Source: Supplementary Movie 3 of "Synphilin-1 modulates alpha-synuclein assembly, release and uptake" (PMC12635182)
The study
The authors co-express two proteins linked to Parkinson's disease, synphilin-1 and alpha-synuclein, in cultured human HEK cells, and study the assemblies (which they call inclusions) the two proteins can form together. Each protein carries one half of the fluorescent protein Venus (VN-Sph1 and aSyn-VC); the halves give a signal only when the two proteins come together.

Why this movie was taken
It is part of the live-imaging description of how these assemblies behave over time. Here the cells are treated with cycloheximide, which blocks protein synthesis. Green is reconstituted Venus, so it reports where synphilin-1 and alpha-synuclein are together. Single panel, live confocal imaging, 12 frames; no other structure is labelled. No clock is printed and the frame interval is not stated. Scale bar 10 µm.

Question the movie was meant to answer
How do the number, shape, size and position of the green assemblies behave over time in cells treated with cycloheximide?

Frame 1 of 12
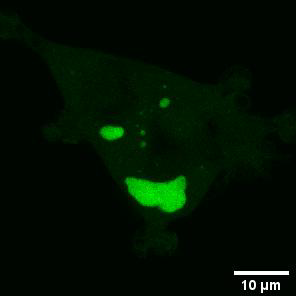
These HEK cells make two partner proteins: synphilin-1, an aggregation-prone protein that binds alpha-synuclein, and alpha-synuclein, a small, abundant protein that binds vesicle membranes in neurons. Venus lights up only where their two halves have joined. In other work this joining is largely irreversible once the chromophore matures [PMC6597557], so the signal marks pairs that have met and tends to hold them together.

Cycloheximide stops ribosomes from making more of either protein. Any later growth of an assembly must therefore draw on existing protein, through fusion, recruitment from the cytosol or Venus still maturing, while shrinkage would point to dispersal or degradation. How assemblies change shape and whether they merge will also hint at whether they are liquid-like or solid.

At the start, most of the visible paired protein in the compact part of the field is concentrated in a few bodies. One irregular mass about 12 µm long dominates, with an oval body of about 4 µm, a rounder one of about 2 µm and several tiny puncta. A faint diffuse pool fills the spread cytoplasm and its protrusions. The mass's lobes and corners suggest smaller bodies that joined without fully rounding up, or confinement by neighbouring structures. The diffuse pool dims in two places, one facing the mass's concave side and one toward the long protrusion. Either could be an unlabelled nucleus, so this may be two touching cells rather than one.

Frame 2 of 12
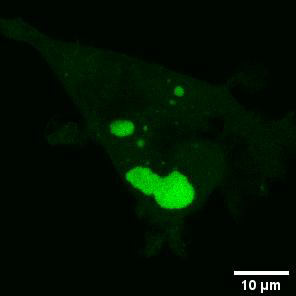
The largest assembly is deformable: its corners have softened, and the crescent is now two rounded lobes, one elongated and one broader, joined by a neck. Surface tension in a soft, viscous material could round each lobe this way, while forces from the cytoskeleton or neighbouring organelles could bend and pinch the mass. The neck fits either an incomplete merger or the start of a split, and a different slice through a turning mass could also contribute. The outline covers nearly a fifth more area, but one optical plane cannot show that it gained protein.

The smaller bodies have stayed separate. The oval one is slightly plumper and has shifted about 2 µm, and the round one has moved about 3 µm without losing its shape. The cytoplasm and its protrusions have also been remodelled, so cytoplasmic movement probably carries these bodies. The puncta cannot be matched individually. A rounded area beside the broad lobe holds more diffuse paired protein than its surroundings, so it is probably a thick part of the cytoplasm. The dim pocket on the mass's inner side and the dim patch toward the long protrusion remain the better candidates for nuclei.

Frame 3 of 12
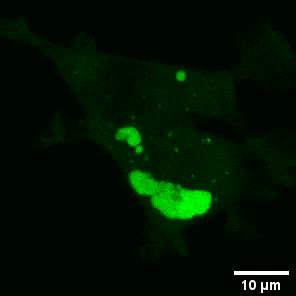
The large assembly has been reshaped rather than relaxing into a sphere. Its broad lobe has stretched from about 7 to nearly 11 µm and flattened on the side facing the cell centre, while the neck to the elongated lobe persists. This weakens the earlier idea that surface tension was rounding the lobes. More likely, a soft but viscous or gel-like body is being pushed by the cytoskeleton or moulded against a neighbour, possibly the nucleus. A dimmer pocket and small knobs along that edge suggest trapped cytosol or organelles, or packed subunits that have not fully blended, though a new optical slice could also reveal them. With synthesis blocked, the larger outline is not evidence of new protein.

The oval body has bent into a hook, and a small round body now sits against its tip, probably a punctum that was already nearby; they still look distinct, so a merger is not established. The isolated sphere moved almost 3 µm toward the cell edge and stayed round.

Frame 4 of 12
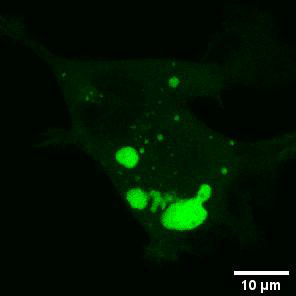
The large assembly has come apart, at least in this optical plane. Its elongated lobe is now a separate, nearly round body about 4 µm across, and the broad lobe has pulled into a smoother ellipsoid about 8 µm long. Between them lie dimmer, ragged fragments where the knobby bridge had been, so the neck was giving way rather than completing a merger, although links could persist above or below this slice.

The hook has also become a nearly round body of about 4 µm. Rounding of released pieces restores the case for surface tension that I discounted last time: the material probably flows slowly, and outside forces can deform or tear it. The irregular fragments may be stiffer, or still tethered. A 2 µm knob joined to the ellipsoid by a neck could be budding off or fusing.

The small body at the hook's tip may have been absorbed or may be a nearby punctum. More puncta are visible, perhaps shed fragments or bodies entering focus. With synthesis blocked, these changes most simply reflect redistribution of existing protein.

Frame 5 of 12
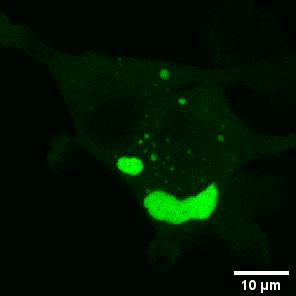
The assemblies have coalesced: the round body, the ragged fragments and the ellipsoid now form one continuous crescent about 13.5 µm long, and the knob has become a pointed tip on it. The separation I read last time as a failing neck was therefore temporary, or the pieces stayed linked outside that optical plane. The crescent's area is roughly that of those pieces combined, so fusion of existing protein accounts for its size without new synthesis.

Its interior looks blended, as expected of material that can flow, yet the shallow waist, corners and tip show that it has not relaxed to a sphere. It is probably viscous or gel-like, with cytoskeletal forces or neighbouring organelles holding it out of round.

The other large body has stretched from nearly round to about 4.7 by 3.3 µm, with a shallow notch. It was either squeezed or took in the punctum beside it. The isolated sphere moved about 2 µm and stayed separate. It lies beyond a narrow cleft from the crescent, in a lobe with its own dark oval region, probably a nucleus. A second, weaker dim area lies beside the crescent. These are probably two touching cells, so the sphere and the crescent may have a membrane between them and be unable to meet.

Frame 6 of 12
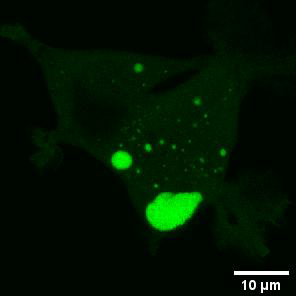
The large assembly is relaxing after its fusion. The crescent has shortened from about 13.5 to 11 µm and thickened to about 7 µm; its waist has filled in, leaving only a small notch on the side facing the cell centre. Material driven by surface tension would flow this way, drawing the arms into one mass. Its area in this plane falls by about a sixth, as expected if a rounding body also thickens in depth, so this is not evidence of loss. The blunt tip and flattened inner side show that relaxation is incomplete, probably because the body is viscous or still pressed by its surroundings.

The neighbouring body has rounded from 4.7 by 3.3 to about 3.8 by 3.5 µm and lost its notch. This smaller body has relaxed further, as expected if rounding time scales with size, and its slightly smaller outline gives no sign of growth.

The isolated sphere moved almost 5 µm, if it is the same one. The cleft beside it has opened into an empty gap as dark as the space outside, which supports two touching cells with the sphere on the far side from the large assembly. More puncta are visible around the large bodies without joining them, so coalescence there is probably limited by contact.

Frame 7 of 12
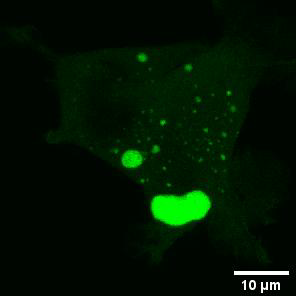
The large assembly has stopped relaxing toward a sphere and is being bent again. Its pointed end has swollen into a rounded lobe about 5 µm across, and the side facing the cell centre is concave once more, while the body has gone from about 10 by 7 to 11 by 6.5 µm. The rounding I described last time was therefore not a steady trend. Flowing material probably rounds each end locally while cytoskeletal forces or a neighbouring organelle hold the whole out of shape, though rotation through the optical plane could contribute. The similar area gives no sign of net growth or loss.

The neighbouring body keeps its size, about 3.8 by 3.4 µm, and shifts 2 µm inward as the adjacent cell edge draws in, consistent with being carried by cell remodelling. It looks dimmer while the large assembly looks brighter, so a focus difference is likelier than degradation. Many puncta remain scattered and unmerged, so cycloheximide has not cleared them.

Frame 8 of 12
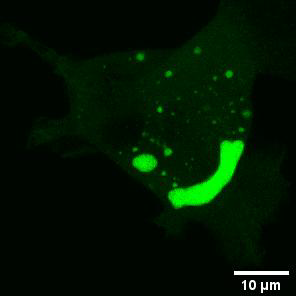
The cell has drawn its large assembly out into a curved rod. The body was about 11 by 6.5 µm and is now about 17 µm end to end, 18 to 19 µm along its curve and just over 3 µm wide, one end reaching up near the opposite cell margin. Its area in this plane rises by nearly a fifth. A body that was thicker in depth would expose more area when stretched out in the plane, so existing protein can account for this; a rotated or shifted slice could contribute.

Surface tension alone would shorten and round such a body, so an outside force is probably stretching it or moulding it around the cell interior. Both ends are flared with corners, and the far end is notched, suggesting tethering or pulling by cytoskeleton or membranes, none of which is labelled. The rod stayed continuous, fitting soft, cohesive material.

The neighbouring body has stretched to about 4.5 by 3.2 µm and moved over 2 µm, so forces act on it too. Fewer tiny puncta are visible: some may have fused or been swept up, or left focus.

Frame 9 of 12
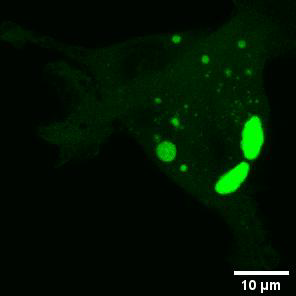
The large assembly has divided, or nearly so. The curved rod is now two smooth ellipsoids, about 8 by 4 and 7.5 by 3.5 µm, nearly end to end with a gap under 1 µm. Stretching probably thinned the rod until it gave way, with surface tension helping to pinch it, since the flared, notched ends have been replaced by rounded tips. Signal in the gap stays well above the cytoplasm, so optical blur or a thin thread may bridge it, and the earlier apparent split was reversed. The combined area is roughly a quarter smaller than the rod's, but pieces thickening in depth could explain that without degradation.

The neighbouring body has relaxed from 4.5 by 3.2 µm to a near-circle of about 3.8 µm, supporting its ability to flow. It is dimmer, though focus may contribute.

The cytoplasm around the assemblies has been reorganised. A broad arm from the side holding the large assembly now crosses over or under the neighbouring cell and spreads beyond its edge. The large assembly and three larger puncta moved about 7–8 µm in nearly the same direction, the neighbouring body only about 4 µm. Bulk movement of the cell probably carries the assemblies, and its uneven pull could have helped break the rod.

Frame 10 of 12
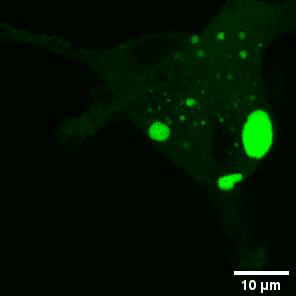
The two daughter pieces have moved further apart and become unequal, so the assembly's division now looks convincing: in the new gap of almost 4 µm the signal falls to cytoplasmic level. The larger piece has widened from about 4 to 5.5 µm and lengthened from about 8 to 9 µm, while the other has shrunk to about 4.5 µm long, with a round head and a narrow tail pointing toward its former partner. One gained about 13 µm² in this plane and the other lost the same, leaving their combined area unchanged. Material may have flowed from one to the other through a brief contact or a thread across the earlier narrow gap, the tail being a remnant of that bridge, though tilt or focus could mimic such a transfer. Either way, the larger body's wider outline requires no new synthesis.

The larger body is also less elongated, consistent with slow relaxation, whereas the tail has not retracted and may be held or pulled.

The neighbouring body moved nearly 4 µm, kept its size and brightened again, so its earlier dimming was probably focus rather than loss. The punctum beside it is no longer clearly identifiable, but many others persist, so cycloheximide has not caused general clearance.

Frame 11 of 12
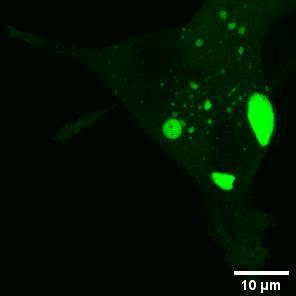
The split has held: the gap between the two daughter bodies has widened from about 4 to 7.5 µm, with no bridge visible in this plane. The smaller body's tail has been drawn in, leaving a compact wedge, so my suggestion that the tail was being held no longer fits well. Its corners and flat inner side show that surface tension has not rounded it. The larger body has turned into a teardrop, about 10 by 5 µm, tapering toward its former partner. Both bodies flank a dim region, possibly the nucleus, and are probably squeezed between it and the cell margin.

The neighbouring body, away from that dim region, stays almost circular at about 3.7 µm while moving over 2 µm. It covers nearly the same area as the wedge, so size does not explain why one is round and the other angular. Confinement of the wedge is a likely reason, though a difference in material, or in which cell each body lies, could also contribute. A small punctum touches the circular body, but fusion is not established.

More puncta are visible near the cell centre, through shedding or a focus shift. The arm that had crossed the neighbouring cell is now a thin sliver beyond its edge, with no visible connection, so it has probably retracted and left its tip behind. The large assemblies persist under cycloheximide without evident growth or clearance.

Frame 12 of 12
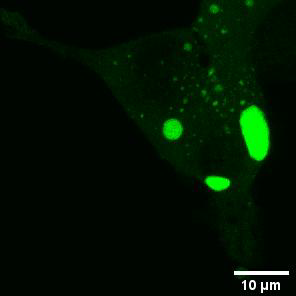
The two daughter bodies are smoothing out while staying apart. The larger one's tapered end has filled in, turning the teardrop into a blunt ellipsoid about 10 by 5 µm. The smaller one has lost its corners and become a lens about 4.7 by 2.7 µm. Surface tension in slowly flowing material would erase corners this way. The lens stays flat where it faces the dim region, supporting compression against a neighbour, possibly the nucleus. The gap has narrowed to about 6 µm as the larger body moved nearly 3 µm along the margin.

The neighbouring sphere barely moved or changed size. The punctum that touched it is gone; it may have fused, adding too little volume to detect, or drifted away. The isolated sliver of the arm has also disappeared.

Over the movie, the large assemblies merged, stretched and split while many puncta persisted. With synthesis blocked, this fits remodelling of existing protein without evident clearance, though a single plane and the absence of an untreated cell in this movie limit that conclusion.

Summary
Venus marks where synphilin-1 and alpha-synuclein have come together. With cycloheximide blocking new protein, existing assemblies are mainly remodelled; no clock is shown, so times are frame numbers. The field probably holds two touching HEK cells, separated in places by a cleft (frames 5–6), with two dark nucleus-like regions. At frame 1, one irregular mass, two smaller bodies and a few puncta sit in a faint diffuse pool. By frame 4 the mass appears split, its smaller pieces rounded. At frame 5 it is one crescent again, which thickens by frame 6, then bends at frame 7. At frame 8 it is drawn into a rod about 17 µm end to end. At frame 9 it is two bodies still almost touching; by frame 10 they are clearly apart and unequal, and they stay so along the cell margin to frame 12. A neighbouring body rounds and holds about 3.8 µm. The material behaves as a soft, cohesive, probably viscous or gel-like body: surface tension smooths it, while moving cells and crowded surroundings probably stretch and confine it.

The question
Partly answered. Number: the main mass goes from one body to an apparent two or more pieces (frame 4), one (frames 5–8), then two (frames 9–12), while visible puncta rise from a few at frame 1 to many by frame 7 and persist. Shape: the mass changes repeatedly, whereas the neighbouring body becomes nearly circular (frames 9–12). Size: total large-assembly area rises from about 57 to 82 µm² by frame 3, then varies and ends near 60 µm², so there is no sustained growth or loss; frames 9–10 shift about 13 µm² from one piece to the other. Position: bodies shift several micrometres per frame, about 7 µm at most, and the main assembly ends flanking a dim region near the margin. The paper's other two movies, which the captions do not describe as treated, show a lobed cluster that largely keeps its form and bodies that fuse, without a comparable stretch and split. That fits the authors' description of greater fluidity under cycloheximide, but few cells, one optical plane and unstated intervals prevent rates or firm attribution to the drug.

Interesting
First, more puncta become visible although synthesis should be blocked (frames 1, 4, 7). They could be shed from large assemblies, condense from the diffuse pool, brighten as Venus matures, or enter focus. Confidence that more are visible is high; confidence in any cause is low. Fast volumetric imaging with photoconverted assemblies, plus a check that synthesis is blocked, would separate these.

Second, the neighbouring sphere is dimmer than the main assembly (frames 7, 9, 12). It could hold less protein or a different synphilin-1 to alpha-synuclein ratio, or lie in the other cell. Depth also matters, and about half of the main assembly's outline is at the display ceiling in frames 7 and 9–12, so the true difference is unknown. Confidence is low to moderate. Unsaturated z-stacks, separate labels for each protein and FRAP would test this.

Third, the smaller daughter piece is angular or flattened at the margin while a sphere of nearly the same area stays round (frames 10–12), suggesting that local forces or confinement govern shape rather than size. Confidence is moderate, because material or cell could differ. The rod breaks as a broad arm crosses the neighbouring cell and the assemblies shift together (frames 8–9), so cell movement may supply the force. Labelling membrane, nucleus, actin and microtubules, then perturbing each cytoskeleton, would test it; split Venus may itself stiffen assemblies, so intact tags are needed.

